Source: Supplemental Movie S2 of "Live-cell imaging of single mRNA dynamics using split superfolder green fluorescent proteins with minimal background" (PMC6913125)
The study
The authors build and test a way of labelling mRNA in living human U2OS osteosarcoma cells with superfolder GFP split into two or three fragments. The fragments are designed to be non-fluorescent until they are brought together on a target mRNA.

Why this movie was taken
It is part of testing the three-fragment version for following mRNA in live cells. The cell received, by lentivirus, a reporter mRNA encoding tagRFP657 with 12 paired MS2-PP7 binding sites in its 3' untranslated region, together with MS2 coat protein fused to GFP10, PP7 coat protein fused to GFP11, and the large fragment GFP1-9. The single greyscale panel shows GFP, intended to report reassembled GFP on reporter mRNA; tagRFP657 is not shown. No drug treatment is stated. Wide-field fluorescence, 150x objective; 100 frames, 100 ms exposure, 10 frames per second, clock 0.0 to 9.9 s, played in real time. Scale bar 10 µm.

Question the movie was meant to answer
Where in the living cell is labelled reporter mRNA signal detected, and how does it behave over ten seconds?

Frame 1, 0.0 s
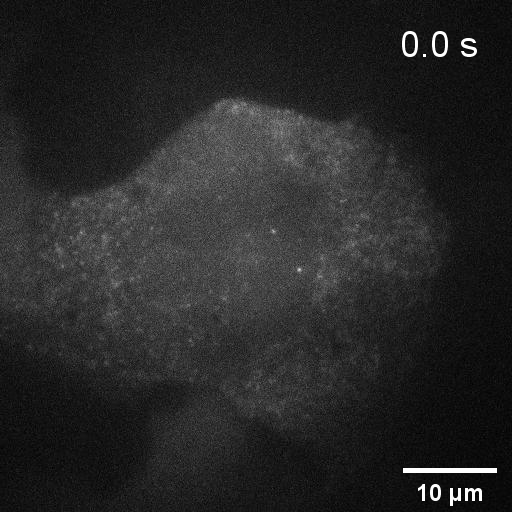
This U2OS cell makes a reporter mRNA whose 3' untranslated region carries 12 paired MS2-PP7 hairpins. MS2 coat protein brings GFP10 to each pair and PP7 coat protein brings GFP11, so the two strands sit side by side and can capture GFP1-9 to rebuild a fluorescent GFP. One transcript can therefore gather about a dozen GFPs, perhaps more because coat proteins bind as dimers, and stand out as a point, while unassembled fragments should stay dark. In other split-GFP systems, assembly is slow, limited by chromophore maturation, and irreversible (PMC6678664), so ten seconds should mostly reveal the movement of RNAs already labelled. The movie asks where those RNAs are and whether they diffuse, travel or stay put.

At the start, the cytoplasm holds many faint puncta, densest in the lobes around a smoother central region that is probably the nucleus, although no nuclear marker is shown. The puncta are probably single mRNAs or small groups. Two sharper spots within the central region stand three to four times higher above their surroundings than a typical cytoplasmic punctum. They could be transcription sites, where several nascent RNAs cluster at an integrated reporter gene, or bright mRNPs above or below the nucleus. A few much fainter points also lie in this region. The diffuse haze may combine out-of-focus mRNA, GFP reassembled off target and autofluorescence. A single frame cannot separate these possibilities; mobility will help.

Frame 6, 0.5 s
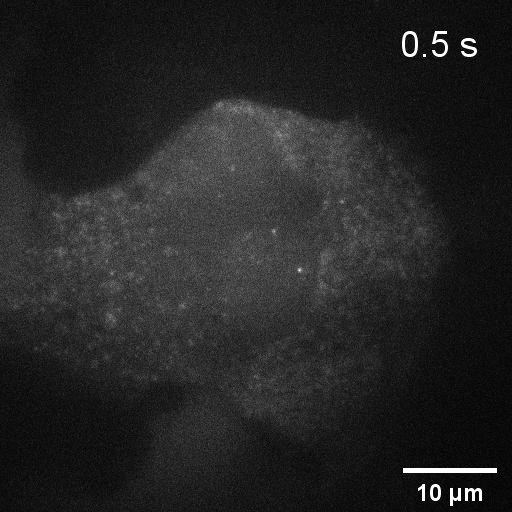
The labelled mRNA is already showing two kinds of mobility. In the cytoplasm the puncta reshuffle from one tenth of a second to the next, so many cannot be matched across the half second, while the lobes as a whole stay where they are. This fits individual mRNPs jostling in all directions and slipping in and out of focus; in other mammalian cells, cytoplasmic mRNAs diffusing at about 0.1 to 0.4 µm² per second (PMC13197786, PMC4764586) would cover roughly 0.4 to 0.9 µm in this time. No directed run stands out.

The two bright spots in the presumed nucleus persist in every frame and shift by no more than about 0.1 µm. Something must be holding them, which favours nascent RNAs tethered to chromatin at lentiviral integration sites, though an anchored mRNP above or below the nucleus would look the same. Two fainter points in the upper central region, about as bright as cytoplasmic puncta, also hold their places within about 0.1 µm from the first frame. They are probably single mRNPs that are hardly moving. One of them brightens at 0.4 to 0.5 s, probably through focus or overlap, because new GFP assembly would be too slow.

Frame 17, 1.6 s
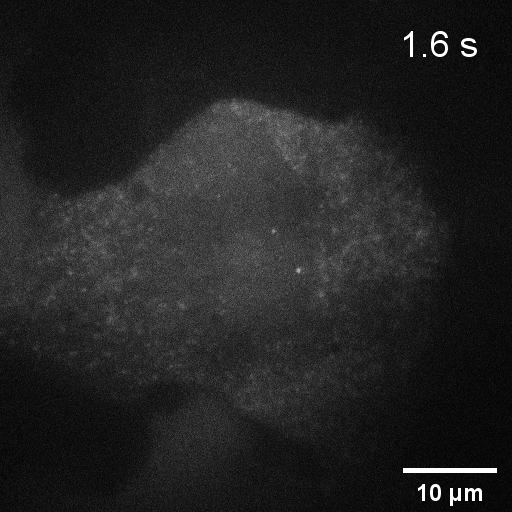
The labelled mRNA keeps its two mobility classes over a second, and the bright pair is already moving as two separate objects. The two spots in the presumed nucleus end about 5 µm apart, close to where they began, whereas a freely diffusing cytoplasmic mRNP would probably have strayed about a micrometre. In between, the lower spot swings by about 0.2 µm and back, so that their spacing narrows from 4.95 to 4.8 µm near 0.8 s and returns to 5.0 µm by 1.2 s. Each therefore seems to have its own flexible tether. Chromatin-tethered nascent RNA remains the likeliest reading, and silent gene loci in other U2OS cells wander by about 0.1 to 0.15 µm around a fixed place (PMC10022681). Anchoring outside the nucleus is still possible.

Most cytoplasmic mRNPs keep redistributing without a sustained directed run, while the lobes hold their overall density. A few below and left of the nucleus are slower: one is followed from 1.1 s within a few tenths of a micrometre, perhaps held on cytoskeleton or ER. In the upper central region, the lower faint point stays within about 0.1 µm. The upper one is replaced by two points about 0.8 µm apart that flicker in turn, so more than one slow mRNP probably lies there.

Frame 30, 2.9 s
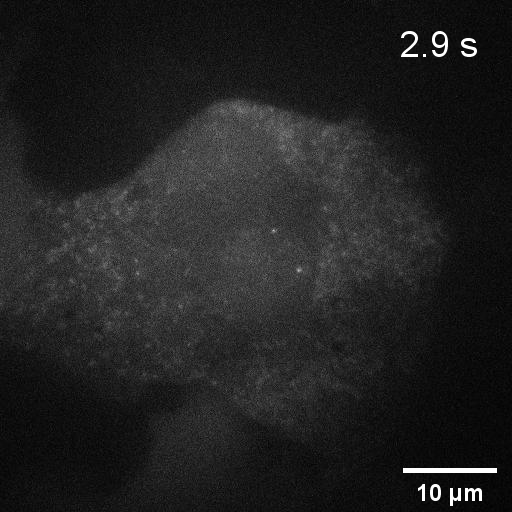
The two bright spots remain anchored while the mRNPs around them keep exchanging. At nearly 3 s each spot is still within about 0.1 to 0.2 µm of its position at 1.6 s, and their spacing stays between 4.9 and 5.0 µm, so longer observation strengthens the case for a stable tether at each. Chromatin-bound nascent RNA stays the likeliest explanation, but still not a proven one.

Cytoplasmic mRNPs show a range of mobility. Near the right-hand cell edge, a small brighter group holds together until about 2.5 s, then loses its outline; its mRNPs probably diffused apart or left focus. Below and left of the nucleus, a punctum can be followed to about 3.5 s within a few tenths of a micrometre, supporting temporary anchoring, although replacement by neighbours remains possible. In the upper central region, the lower faint point keeps its place within about 0.1 µm until about 2.7 s and then sinks into the haze. It was held for longer than most cytoplasmic puncta can be followed, as expected if mRNPs in the nucleus, or trapped beside it, move less. The pair above it also fades. No sustained directed run is evident, and the lobes keep their general distribution, so local movement is not producing visible net transport.

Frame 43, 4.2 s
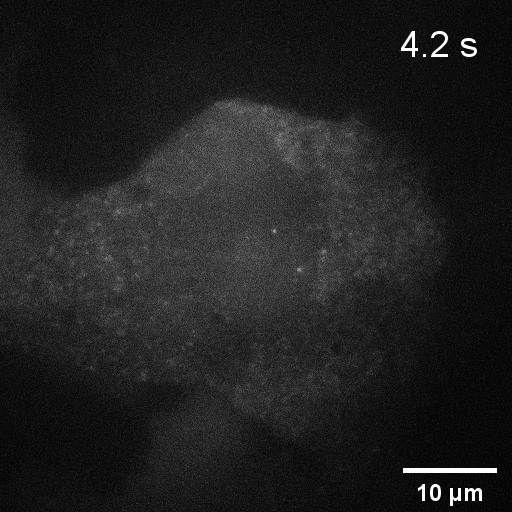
The mobile mRNPs keep exchanging within the cytoplasm but do not spread visibly into the smooth central region. Beside its right-hand border, puncta appear, fade and regroup within tenths of a second, and by 4.2 s a few line that border, yet the border holds. mRNPs this mobile should blur an open boundary within seconds, so a barrier, most likely the nuclear envelope, probably separates the two. This modestly strengthens the view that the central region is the nucleus, though thin cytoplasm above or below it could still hold out-of-focus RNA.

The two bright spots again move only about 0.1 µm and keep their spacing, as expected for nascent RNA on chromatin; anchoring outside the nucleus is still not excluded. The lower spot looks slightly dimmer late in the interval, but small focus changes or bleaching could explain this, so it is not evidence of transcript release. No directed mRNP run stands out.

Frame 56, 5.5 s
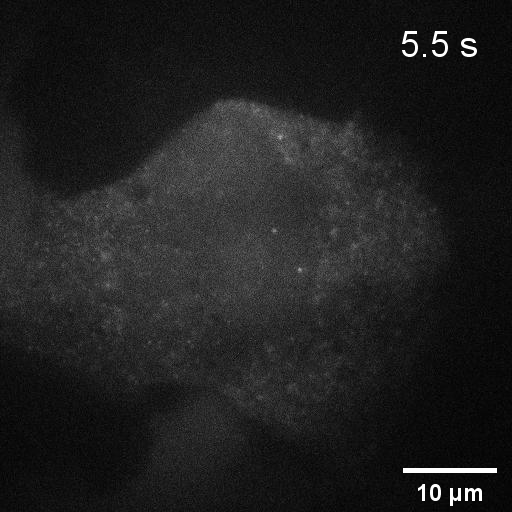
The labelled mRNPs keep exchanging locally, yet the cytoplasm preserves a small region enriched in them. Between the upper right border of the presumed nucleus and the cell edge, a strip a few micrometres long keeps its outline throughout while most of its puncta shift from frame to frame. One point on its nuclear side is an exception, staying within about 0.2 µm throughout, so at least one mRNP there is probably held. Organelles or ER may partly confine RNA in the strip, or the cytoplasm may simply be thicker. Another point flares at 4.5 s and again, more strongly, at 5.4 to 5.5 s in the same place, through a slow mRNP moving in and out of focus or overlap of neighbours; new GFP assembly would be too slow. In the right lobe, one mRNP clear enough to follow moves about 1 µm in 0.7 s, a step that diffusion alone can produce. The puncta lining the nucleus's right border thin out or leave focus after about 4.4 s, so they were not stably docked.

The bright pair shifts by 0.1 µm or slightly more, and spacing briefly reaches 5.1 µm, again as separate tethers allow. The lower spot regains a sharp peak, but relative to the cell its total GFP is still about 15% below that of the first two seconds. Cytoplasmic puncta in the left lobe lose a similar share, so bleaching or focus explains it better than transcript release. Tethered nascent RNA remains likeliest.

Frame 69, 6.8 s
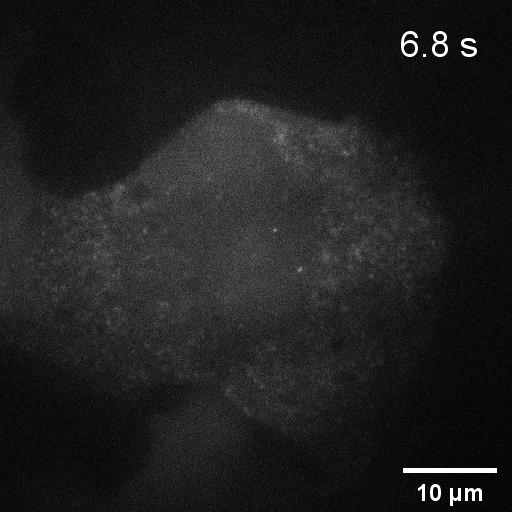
The cytoplasm's internal structure is probably shaping where labelled mRNPs can go. In the enriched strip by the upper right border of the presumed nucleus, the signal forms a loop, clearest around 6.0 to 6.2 s, around a dark hole about 1 µm across; by 6.8 s the loop is a broader patch again. The hole itself is not brief: it and a smaller one just below it remain in place through the interval while puncta change around them. Fixed holes are what organelles that exclude mRNPs would leave, so the loop was probably mobile RNA lining a stationary obstacle. A larger dark void near the upper left cell edge also persists as puncta shift around it. The point that flared in the strip at 5.5 s fades and returns in the same place until about 6.5 s, so mRNPs there may linger, or neighbours may replace them.

The bright pair again moves only about 0.1 µm, still consistent with nascent RNA at two genes. From about 6 s the upper spot is roughly a tenth dimmer relative to the cell, which bleaching or focus could explain. Elsewhere, mRNPs exchange without a clear directed run. Left-lobe puncta regain some contrast but less than at the start, so their dimming is partly lasting; faster bleaching of in-focus GFP or slow focus drift would suffice, without mRNA decay.

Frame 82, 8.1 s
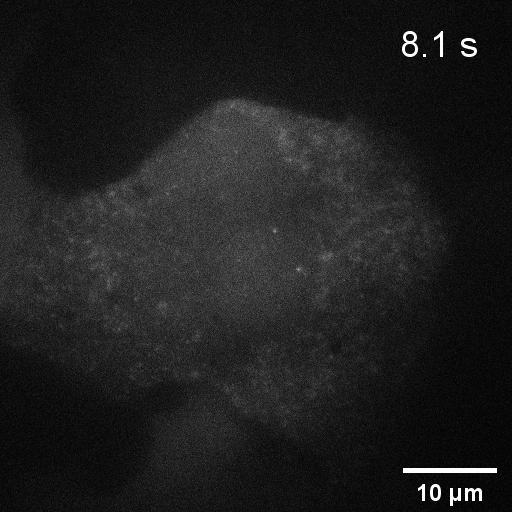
Some cytoplasmic mRNPs now seem to move more slowly as loose groups than their neighbours do singly. About a micrometre outside the right border of the presumed nucleus, a blurred cluster about 1 µm across, already present at the start of the interval, stays in place and becomes most distinct near 7.8 to 7.9 s while the puncta around it rearrange. Several transcripts may share a local trap such as ER or a granule, but overlap of independent mRNPs, or one slightly defocused particle, could look similar. A patch below and left of the nucleus also reappears close to its former place.

In the enriched strip, the part hugging the nuclear border persists. The complete loop does not return, but the two small dark holes stay where they were as RNA around them changes, so the obstacles are lasting and only the RNA lining them is transient. At 8.1 s puncta in the right lobe briefly line up in short rows, perhaps along cytoskeleton, but one moment cannot show transport.

The lower bright spot shifts by about 0.15 µm and the upper by about 0.1 µm, bringing them 0.15 µm closer, as separate tethers allow; their flickering brightness gives no evidence of transcript release.

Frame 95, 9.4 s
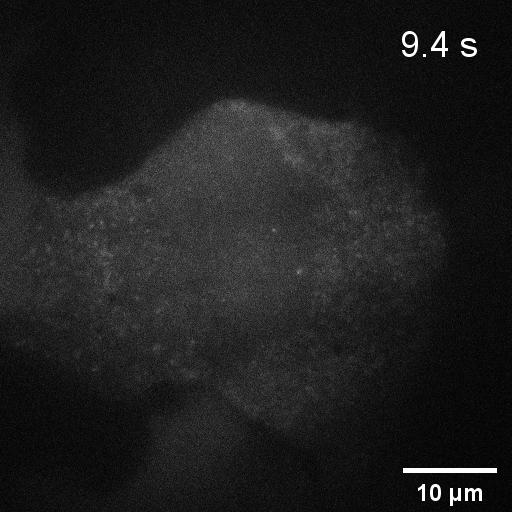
The two bright spots again move independently, now over their largest range. From about 8.2 s the lower spot drifts roughly 0.3 µm away from the upper one, which stays within about 0.1 µm, so their spacing widens from 4.8 to 5.2 µm. Each probably has its own flexible tether. Two genes on separate stretches of chromatin would behave this way, since gene loci in other U2OS cells wander locally by similar amounts (PMC10022681), but separately anchored mRNPs could too. The lower spot's peak also softens while its total GFP stays steady, as a slight move out of focus would produce, so no transcript release is indicated.

The cluster outside the right nuclear border breaks up after about 8.6 s, and the short rows in the right lobe vanish. The cluster had held its place for about two seconds, longer than most surrounding puncta can be followed, so its mRNPs may have been temporarily held together and then released; overlap of slow mRNPs remains possible. The rows were too brief to suggest a track. The enriched strip along the upper right nuclear border persists as its puncta change, so something there still favours RNA or thickens the cytoplasm. Left-lobe puncta become a little sharper by 9.4 s, probably through focus rather than new GFP assembly. No directed run is evident.

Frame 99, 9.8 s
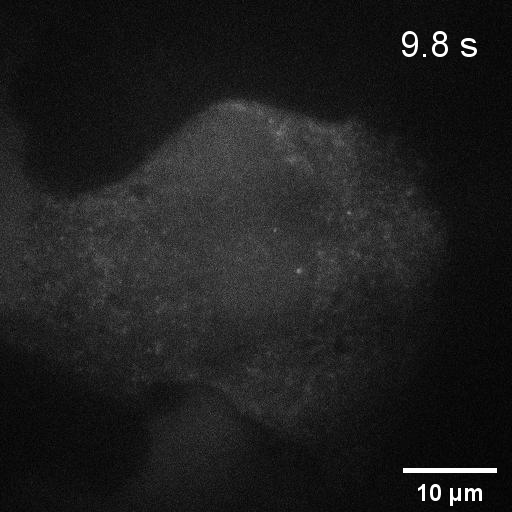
The labelled mRNA ends the movie in the same two states in which it began: tethered and mobile. The spacing of the bright pair narrows by about 0.2 µm, with both spots moving inward by similar amounts, so the recent widening was not sustained separation. Small, reversible movement around a fixed place is what independently tethered sites would show; nascent RNA at two genes remains likeliest, though without a DNA or nuclear marker it is unproven.

About 3 µm outside the right nuclear border, a punctum seen through most of the interval spreads into a blurred patch at 9.6 to 9.7 s and becomes one sharp point again at 9.8 s, within about 0.3 µm of its place at 9.4 s. It is probably one slow mRNP passing through focus, since GFP assembly would be too slow. Left-lobe puncta lose contrast again, while the strip by the upper right nuclear border persists as its puncta change.

Over ten seconds, the cytoplasmic mRNPs that could be followed spread at roughly 0.07 µm² per second, close to the 0.09 to 0.10 reported for another mRNA with the same 12 hairpin pairs (PMC13197786), though crowding biases this estimate toward slow ones. No directed run stands out. This movie alone cannot show that every punctum is one reporter mRNA.

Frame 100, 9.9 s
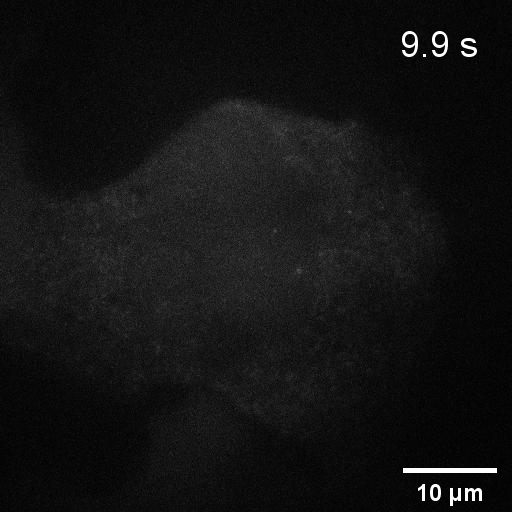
The labelled mRNA does not visibly change state in this last tenth of a second. GFP signal drops by a similar degree throughout this cell and in its neighbours, too fast and too widespread for mRNA decay, coat-protein release or loss of reassembled GFP; reduced illumination or exposure in the final frame is the likely cause.

The two bright spots in the presumed nucleus remain within about 0.1 µm of their places, as tethered RNA should, and they dim along with the rest of the cell, so this is no sign of transcript release. The point that sharpened outside the right nuclear border is still there, shifted by roughly 0.1 µm. That makes a real mRNP more likely than a chance flicker, but one step this short cannot tell anchoring from slow diffusion. Fainter cytoplasmic mRNPs sink into the noise, so their apparent loss says nothing about their number or movement.

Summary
In this U2OS cell, MS2 and PP7 coat proteins are designed to bring GFP10 and GFP11 together on the reporter's 3' untranslated region, where they capture GFP1-9. Assembly is slow and irreversible in other split-GFP systems (PMC6678664), so ten seconds mainly shows the movement of RNA already labelled.

From 0.0 s, faint puncta, probably mRNPs, fill the cytoplasm around a smoother region that is probably the nucleus. Many can no longer be matched after 0.5 s. Those that could be followed spread at roughly 0.07 µm² per second, an estimate biased toward slow ones, and no clear directed run stands out. A few stay within about 0.2 µm for two seconds or more. The lobes keep their general distribution, and the border of the smooth region stays in place, consistent with a nuclear boundary.

Two brighter spots there, about 5 µm apart, stay within about 0.25 µm of their starting places for the whole movie. Their spacing varies between about 4.8 and 5.2 µm from the first second on, with the largest swing between 8.1 and 9.4 s, suggesting separate flexible tethers. These are probably nascent RNAs at two genes. Much fainter, nearly stationary points also lie in this region. Puncta and bright spots slowly lose some GFP relative to the cell, probably through bleaching or focus. The cell-wide dimming at 9.9 s also affects empty background, so it is probably an illumination or exposure change, not RNA loss.

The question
The movie answers this partly. GFP puncta are detected mainly in the cytoplasm, with two bright spots (0.0, 2.9, 5.5 and 9.4 s) and at least ten faint, slow points in the presumed nucleus. Cytoplasmic puncta redistribute within tenths of a second, as locally moving mRNPs would; long straight movements are no commoner than random steps would give. The two bright spots shift only a few tenths of a micrometre over ten seconds.

Three things remain open from the frames alone: whether each punctum is one reporter mRNA, whether the bright spots are transcription sites, and whether their setting is nuclear. The authors' caption describes the cell as one with transcription sites, which agrees with the likeliest reading. The movie has no nuclear marker or RNA-specific control, and crowded puncta moving through focus could hide short runs.

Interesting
1. The two bright spots move separately throughout, most clearly at 0.8 to 1.2 s and 8.1 to 9.8 s. They stand three to four times higher above background than a typical cytoplasmic punctum, and their range resembles that of gene loci in other U2OS cells (PMC10022681). They could be two integrated reporters on different stretches of chromatin. I am confident that both are tethered and fairly confident that they are transcription sites. Reporter DNA and RNA FISH with a nuclear stain, plus a transcription inhibitor in live cells, would test this.

2. The strip along the upper right border of the presumed nucleus stays enriched while most of its puncta change. Two fixed dark holes about 1 µm across lie within it, and a larger one near the upper left cell edge; all three persist throughout. Organelles probably exclude mRNPs from the holes, but cell thickness could explain the strip. My confidence is moderate for the holes and low for the strip. ER, organelle and volume markers imaged in three dimensions would help.

3. At least ten faint points in the presumed nucleus keep their places for seconds, while the cytoplasm reshuffles; the neighbouring cell shows haze but no comparable points. They may be slow nuclear mRNPs, since in other cells over half of tagged nuclear mRNAs are stationary (PMC13197786), or mRNPs or fluorescent debris held above or below the nucleus. The haze could be GFP reassembled away from RNA, autofluorescence or defocus. My confidence is low to moderate. A nuclear marker, optical sections, and cells lacking the reporter mRNA or one fragment would separate these.

